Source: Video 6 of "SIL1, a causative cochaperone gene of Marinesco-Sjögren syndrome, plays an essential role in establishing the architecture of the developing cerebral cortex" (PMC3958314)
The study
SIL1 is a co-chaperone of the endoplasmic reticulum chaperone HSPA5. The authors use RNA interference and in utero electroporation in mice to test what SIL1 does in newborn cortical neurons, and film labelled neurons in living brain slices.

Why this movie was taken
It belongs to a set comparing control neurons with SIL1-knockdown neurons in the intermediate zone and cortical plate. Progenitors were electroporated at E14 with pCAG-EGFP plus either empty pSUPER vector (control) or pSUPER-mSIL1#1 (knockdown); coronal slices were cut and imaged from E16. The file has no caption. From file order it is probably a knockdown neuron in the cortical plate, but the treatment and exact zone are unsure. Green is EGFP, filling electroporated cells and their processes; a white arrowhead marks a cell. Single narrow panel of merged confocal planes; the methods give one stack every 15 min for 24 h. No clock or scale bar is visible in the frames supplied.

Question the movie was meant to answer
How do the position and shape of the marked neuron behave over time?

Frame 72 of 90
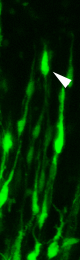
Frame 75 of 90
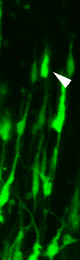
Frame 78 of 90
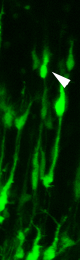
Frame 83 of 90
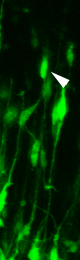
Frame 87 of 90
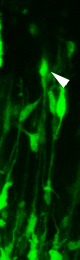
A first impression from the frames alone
An arched, nearly tangential process links the leaders of two migrating neurons, carries a bead, then thins and breaks. Seen: the knobbly leader of the lower right neuron forks. One branch arches sideways instead of toward the pia, and by frame 77 it seems continuous with the process above the left neuron. A bead sits on it in frames 78-84 where it meets another process. By frame 87 the arch is discontinuous, and a small bright fragment remains in frames 87-90. At the assumed 15 min interval it lasts over 2 h. The notes do not describe it. Known: locomoting neurons usually follow radial fibres, although leaders can branch. Inference: this could be lateral sampling of a neighbour's fibre, a transient neuron-neuron contact, or a tether that snaps as the cells move. Merged planes cannot separate contact from crossing.

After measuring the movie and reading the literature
A migrating neuron's side branch extends, then retracts
In a control brain slice, one migrating neuron's forked front process sends a branch sideways across its neighbours for about five hours and then gradually pulls it back, which looks more like ordinary exploration than a tether that snaps, although brief contact cannot be ruled out.

Whether this arch touches its neighbours cannot be tested here: 20 planes spanning 50 um were merged in one colour. What follows is one branch, of one neuron, in one movie.

Newborn cortical neurons climb towards the brain surface behind a leading process that can fork and probe its surroundings. The first reader saw one fork's branch arch sideways, apparently join a neighbour's leader, carry a bead and break. The arch is real; the breaking is not supported.

First, identity. By eye, the marked cell matches the upper, control row of Figure 9F, and sd8 matches the knockdown row. So this is Video 5, a control, and the arch is not evidence about SIL1 loss.

The branch stands above background along most of its path, with negligible drift. It starts earlier than reported, as a stub in frames 67-68. It reaches 31 px in frame 76, seems to dip to 21 px in frame 79, grows to 44 px in frame 83, then shrinks through 40, 37, 33 and 24 to 19 px in frame 88. Tips were placed by eye, so the early dip is uncertain; the later growth and shrinkage is not. The base survives and turns back towards the pia. That is gradual retraction, not snapping. The 'fragment' of frames 87-90 was already there by frame 79 and appears to sit on another neuron's trailing process.

The bead speaks partly against my reading. It is brighter than the two crossing fibres added together in frames 78-82, though not in 83-84, and it stays in one place while the tip moves. Only in frames 79-80 does it coincide with the tip. A contact site, a varicosity or a crossing would all fit. The wide-field control movie matches this site late on without clearly showing the arch, which could mean different planes or contrast; I did not test that.

A second, brighter bridge from the same fork to the left neuron in frames 79-82 was missed. Lateral or forked branches appear, by eye, in 3 of the 5 other movies; the arch itself was not scored in them.

Figure 9 and the passages read do not mention the arch; sd9-sd15 were not opened. The nearest opened paper, a review, describes processes that explore, extend and retract, and another reports split leaders. My reading is ordinary leader-branch exploration, 0.7 likely. Transient contact, 0.2, needs separate planes or two colours.

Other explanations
1. Transient neuron-neuron contact (0.2 as the main account; could co-exist with exploration). For: bead fixed at a crossing and brighter than the sum in f78-82; arch meets the left neuron's process in projection in f77 and its leader in f82-86; second bridge in f79-82. Against: no response of the partner was measured; bead no brighter than the sum in f83-84; depth unavailable. In wide-field sd3, matched here at r 0.81-0.86, the arch is not evident; this may be different planes or contrast and was not tested further.
2. Tether that snaps (0.03). For: arch discontinuous at the end. Against: stepwise shortening, surviving base, 'fragment' present before the end.
3. Axon or collateral of a third cell (0.06). For: trailing processes fill the field and one has its own side branch in f82-90. Against: arch stays rooted at the same fork for about 20 frames.
4. Noise, drift or compression (under 0.01): checks.
5. SIL1-knockdown effect: not applicable if the figure match is right, because this is the control.

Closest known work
Nearest opened: PMC4231986 (keyword passages), a review: long leading processes explore the environment, multipolar cells extend and retract processes in different directions, and branched leaders in the cortical plate follow Cdk5, LKB1 or FGF13 loss. Same: dynamic processes and branched leaders. Differs: here a control cell with one tracked branch crossing neighbours in projection. 
PMC7596244 (opened by keyword passages): primate migrating neurons, with a 'bipolar branched' class and scarce split leading processes. Same: forked leader. Differs: species, neurospheres, no branch-to-neighbour event. 
PMC3904877 (opened by keyword passages): L1 knockdown gives longer, undulated leaders. Differs: main leader, not a side branch. 
PMC1950908 (not opened; search abstract only): interneurons with radial glia. 
LEFT AS NEW: only the anecdote of one branch crossing a neighbour's leader; no opened paper was found describing exactly that, but it is a routine variant.

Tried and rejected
Automatic minimal-cost tracing ran through bright somata in several frames (about 66-115 px) and those lengths were discarded for hand-seeded, ridge-snapped traces. The multi-scale search for the crop in the wide field returned nothing at first and was redone; same-frame matching gave stable positions near (360,210) in sd3 in frames 51-87, but frames 11 and 31 locked elsewhere, so the same-slice claim is limited to later frames. An aligned depth comparison with sd3 was not done. My first draft read the bead as a tip swelling and f83-84 as plain overlap; re-reading a check showed excess brightness also in f78, f81 and f82 and a fixed position, so that claim was narrowed and contact raised. Bead values in f74, f85 and f86 were contaminated by passing somata.

